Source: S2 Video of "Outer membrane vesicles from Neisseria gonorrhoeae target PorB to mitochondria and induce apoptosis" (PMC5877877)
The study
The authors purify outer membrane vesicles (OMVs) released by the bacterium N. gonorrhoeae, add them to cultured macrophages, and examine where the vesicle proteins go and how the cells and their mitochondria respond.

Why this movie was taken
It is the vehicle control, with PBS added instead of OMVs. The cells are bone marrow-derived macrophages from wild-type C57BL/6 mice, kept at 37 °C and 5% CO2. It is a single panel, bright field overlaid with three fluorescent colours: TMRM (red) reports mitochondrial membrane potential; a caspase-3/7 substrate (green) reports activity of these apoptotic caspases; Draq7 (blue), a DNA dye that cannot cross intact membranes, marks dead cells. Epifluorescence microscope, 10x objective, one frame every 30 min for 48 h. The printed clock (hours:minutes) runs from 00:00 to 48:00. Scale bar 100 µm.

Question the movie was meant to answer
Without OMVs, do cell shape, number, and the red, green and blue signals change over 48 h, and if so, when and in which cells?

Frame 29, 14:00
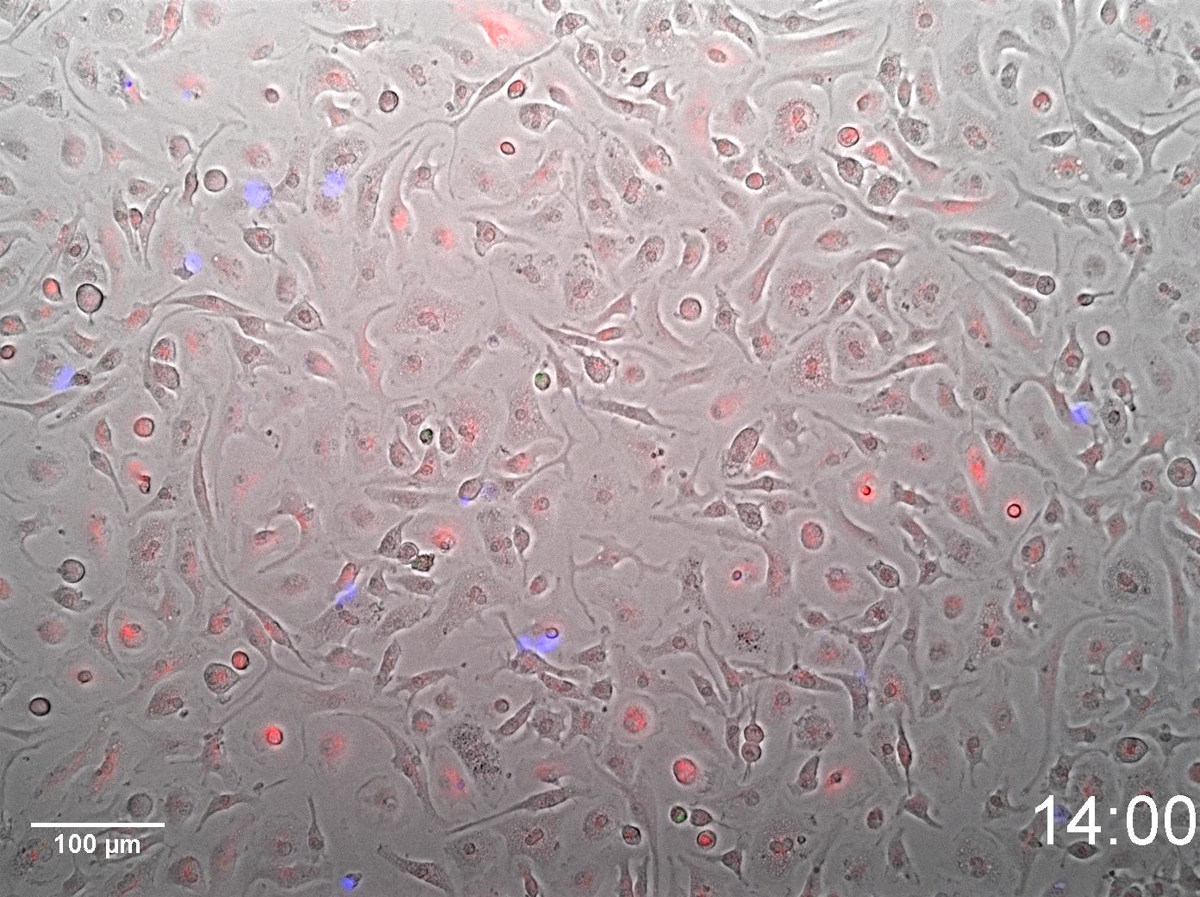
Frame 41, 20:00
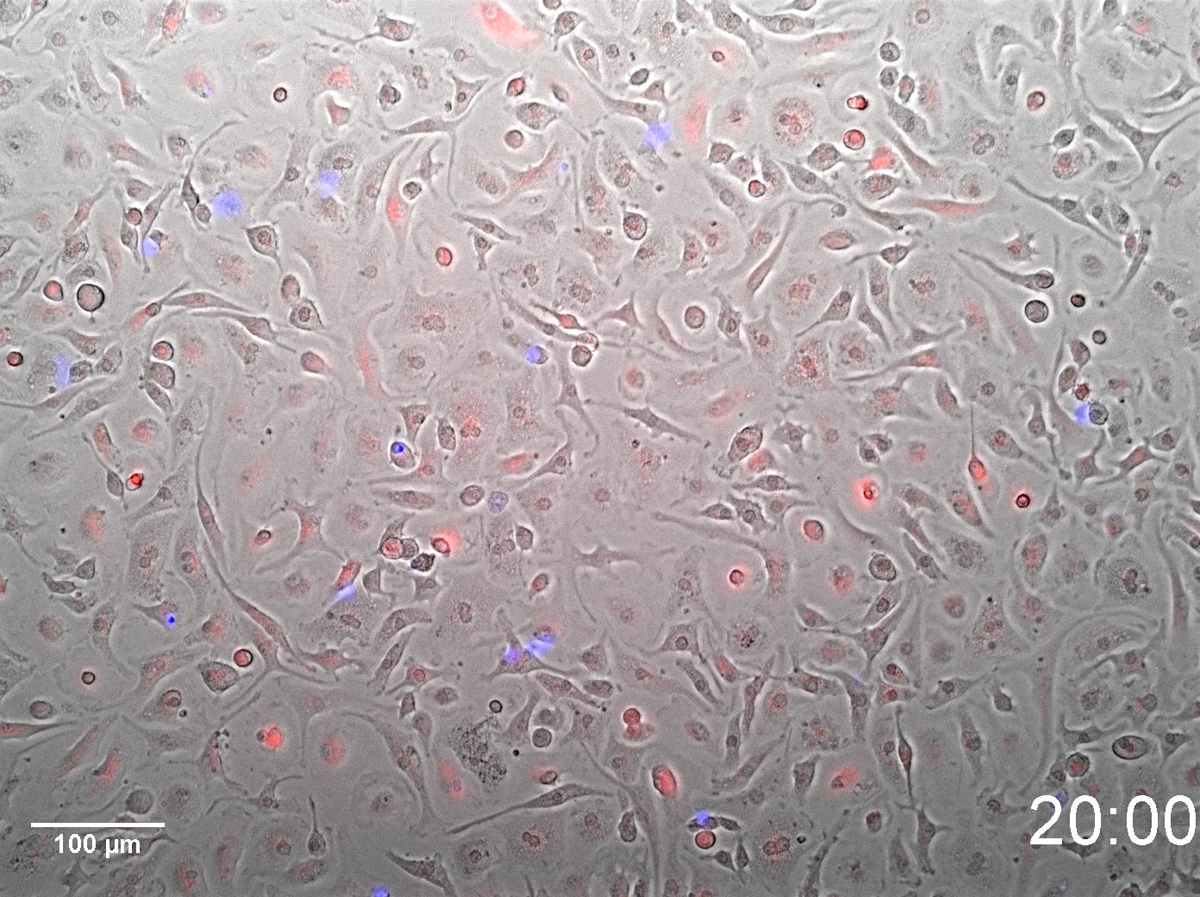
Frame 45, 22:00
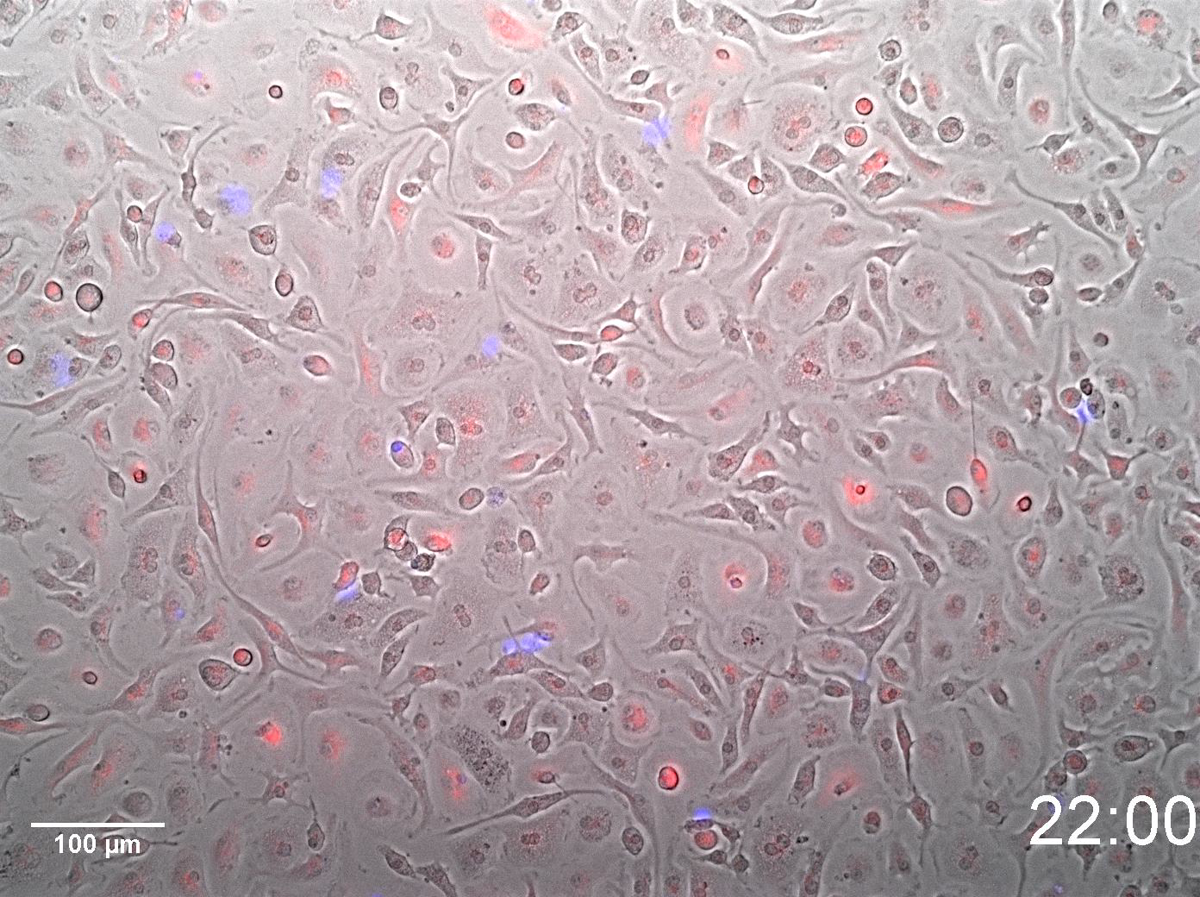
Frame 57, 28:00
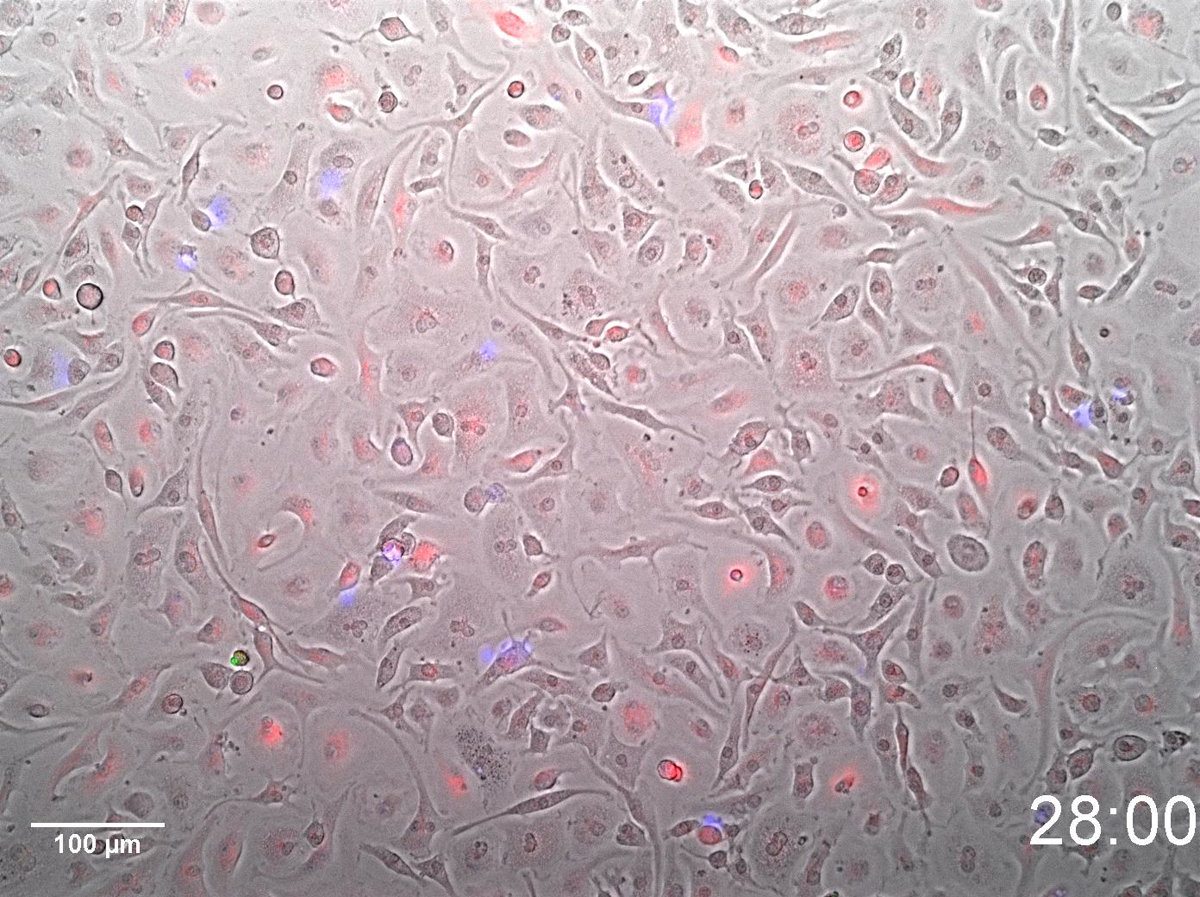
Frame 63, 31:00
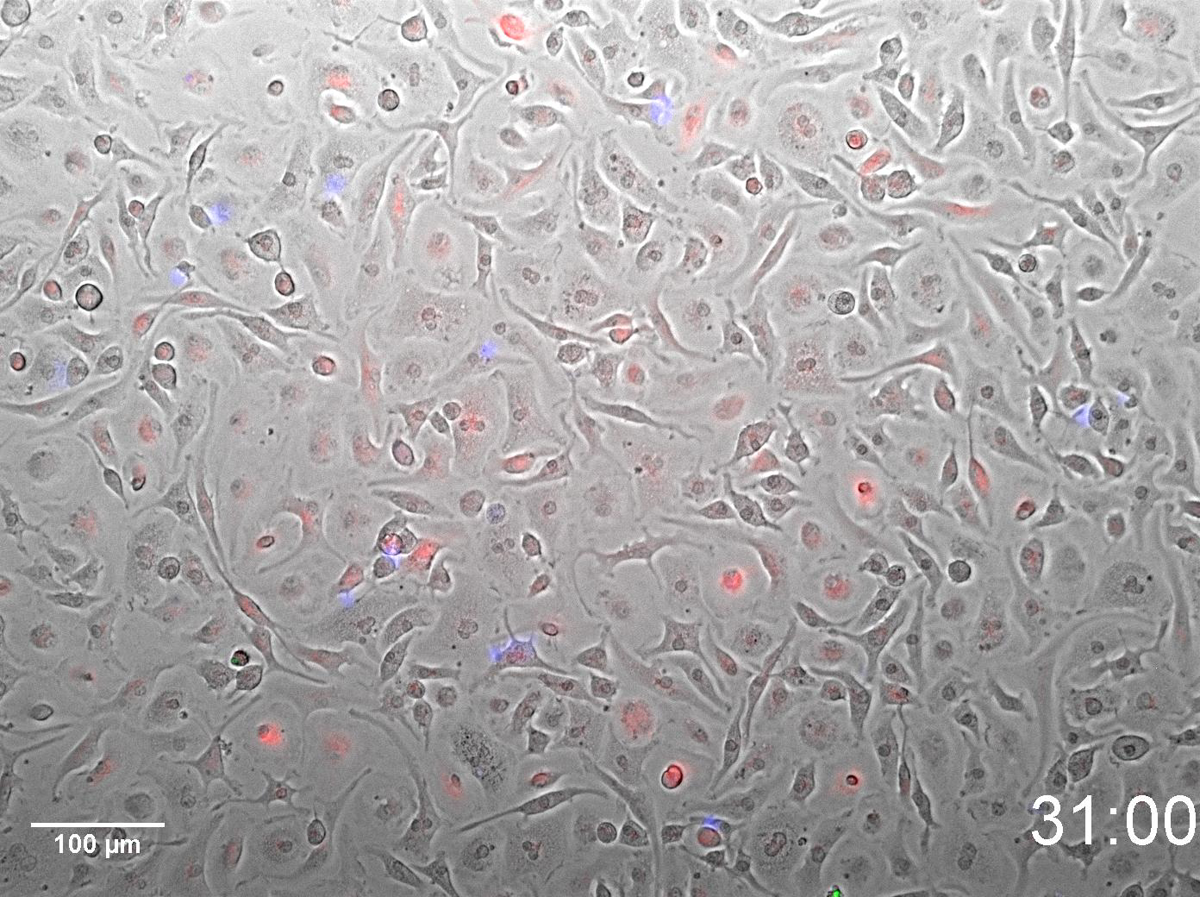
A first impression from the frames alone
Caspase reporter fades and then flares just before membrane failure. Seen: in several cells the caspase-3/7 signal is weak or nearly lost, then rises sharply at 15:00-15:30, 16:00-16:30, 22:30-23:30, 34:00 and 41:00, with Draq7 following within about 0.5-1.5 h. The peaks fall in different frames in different cells. Inference: a second burst of caspase activity, access of cleaved dye to newly exposed DNA, or faster substrate entry through a partly permeable membrane that still slows Draq7. The last would imply an intermediate permeability stage. Because the substrate is in the medium, intensity here may not equal caspase activity.

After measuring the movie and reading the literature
Caspase dye flares shortly before dying macrophages leak
In six dying macrophages of the control movie a green caspase-sensing dye, after fading or staying dim, brightened sharply and was replaced by a dead-cell DNA dye in the next half-hour frame; this may report a membrane starting to leak, not new caspase activity, but that cause is untested.

What cannot be tested here comes first: the files contain no caspase activity sensor, no second permeability dye and no lysis control, so the cause of the flare is inferred.

A few macrophages in the vehicle-control movie die spontaneously. They round up, some with a brief TMRM brightening, then darken, turn green, and later become Draq7-positive. The reader's observation holds. Of 13 green-then-Draq7 events, four fade and then flare, at 16:00-16:30, 22:30-23:30, 34:00 and 41:00, the last weakly; two more stay dim and then rise four- to six-fold, peaking at 15:30; seven show no second rise. In all six flaring cells Draq7 appears in the frame after the last green frame, and green is lost, not masked. Neighbouring cells change in opposite directions, which excludes field-wide gain.

In the OMV-treated movie none of 32 events shows fade-then-flare, but 18 are one-frame green flashes immediately before Draq7. These flashes coincide with loss of bright-field contrast (texture SD 29.2 to 18.9, p = 5e-5). About 3 of 14 displayed flashes were in flat cells, and in one binucleate cell both nuclei lit together. Chosen without looking at green, 12 of 24 OMV and 8 of 12 PBS Draq7 onsets had green in the frame before.

The reading I favour, at about 55%, is that the flare marks the start of secondary necrosis, when green dye reaches DNA ahead of Draq7. Several measurements go against it. About 11 of 14 displayed flashes follow shrinkage or blebbing, as real caspase activity would predict. Two of six PBS flares begin about 1.5 h before any bright-field change. A third to a half of Draq7 onsets show no green beforehand. One OMV cell may have shown faint blue-free green for 17 h without Draq7, so brevity is not universal; and one PBS cell had a faint blue tint before its flare. A caspase burst before lysis therefore remains a serious rival. Q-VD-PH removes both green and death and cannot separate them. Bleaching could explain the fade.

The paper reports that the signal is transient and shows green giving way to Draq7 in S3 Fig; Figs 8, 9 and 10 do not show the fade or flare. Its conclusion that OMVs activate caspases also rests on cleaved caspase-3 blots and is not overturned.

Graded permeability before DNA-dye staining is known: 10-kDa dextran enters before SYTOX Blue. What is left as new is the behaviour of this reporter. Decisive tests: minute-scale imaging with a caspase FRET sensor, late inhibitor, omission of Draq7, and lysis of healthy cells in the same medium.

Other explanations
1. Real burst of caspase-3/7 shortly before lysis (about 30%). For: the reporter needs DEVD cleavage in principle; cleaved caspase-3 is on the OMV blots (Fig 8D); Q-VD-PH removes the green signal; about 11 of 14 displayed S1 flashes follow shrinkage or blebbing; in 2 PBS cells the flare starts before the bright-field change. Against: timing locked to Draq7, flat cells that flash, and a flare after about 6 h with no detectable green. Q-VD-PH also removes death, so it does not separate the two.
2. DNA unmasking or redistribution of already-cut dye as the cell swells (about 10%). For: the spot is nuclear. Against: S1 one-frame cells had no detectable green before.
3. Display gain, focus or blending (under 3%). Against: neighbours change in opposite directions in the same frames; flashes occur at frames 19-93.
4. Engulfment by a neighbour (about 2%). Corpses are dragged away mainly after Draq7 appears.
The fade is a separate question: photobleaching is plausible, since PMC5261025 reports that this reporter bleaches over 48 h of imaging; dye export or falling activity are alternatives. Green loss at Draq7 entry may be displacement, quenching or washout; not separable here.

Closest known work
Nearest: PMC8720079 (opened). In L929sAhFas cells in secondary necrosis, 10-kDa dextran enters before SYTOX Blue stains DNA, a short sublytic stage promoted by GSDME. Same: a permeability step before DNA-dye staining. Differs: dextrans and flow cytometry, no caspase reporter. What is left as new: only that a caspase-3/7 DNA-dye reporter brightens in the frame or frames just before Draq7, sometimes after fading, and is then lost.
PMC5261025 (opened): CellEvent, DRAQ7 and YOYO3 kinetics; the reporter bleaches and YOYO3 stains more cells faster than DRAQ7. No flare in the passages read.
PMC8289853 (opened): DNA dyes differ in what they report in secondary necrosis.
PMC10657445 (opened): NINJ1 loss in MEFs reduces LDH release but not Sytox Green entry in secondary necrosis, i.e. graded permeability.
PMC5253725 (opened): FRET caspase probe suddenly lost at secondary necrosis; opposite sign.
PMC6294780 (opened): macrophage pyroptosis timed to Sytox Green; no caspase-dye flare in the passages read.
PMC12697764 (opened): GSDME-independent secondary necrosis; no CellEvent passage found.
PMC6797504 (not opened; abstract): GSDME and secondary necrosis in mouse macrophages.
Ten title-and-abstract searches found no report of this flare; a methods note or manufacturer text could be missed.

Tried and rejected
First trace script ran out of memory; redone in a check. Field gain, repeated frames and masking of green by blue were tested and rejected. Automatic linking of green objects in S1 was contaminated by faint static detections near the lower corners; its counts (Draq7 rise after 25 of 61 one-frame tracks) are not used as evidence but do not show that every brief green object precedes Draq7. A faint blue tint in (414,560) at frames 39-45, before its flare, could be early Draq7 and would go against green entering first; the follow-up measure was noisy and inconclusive. The green-then-Draq7 selection is biased, so onsets were also selected without green: 12 of 24 S1 and 4 of 12 PBS onsets had no green in the frame before. An earlier statement that all flaring cells pale at the flare was narrowed to 4 of 6.

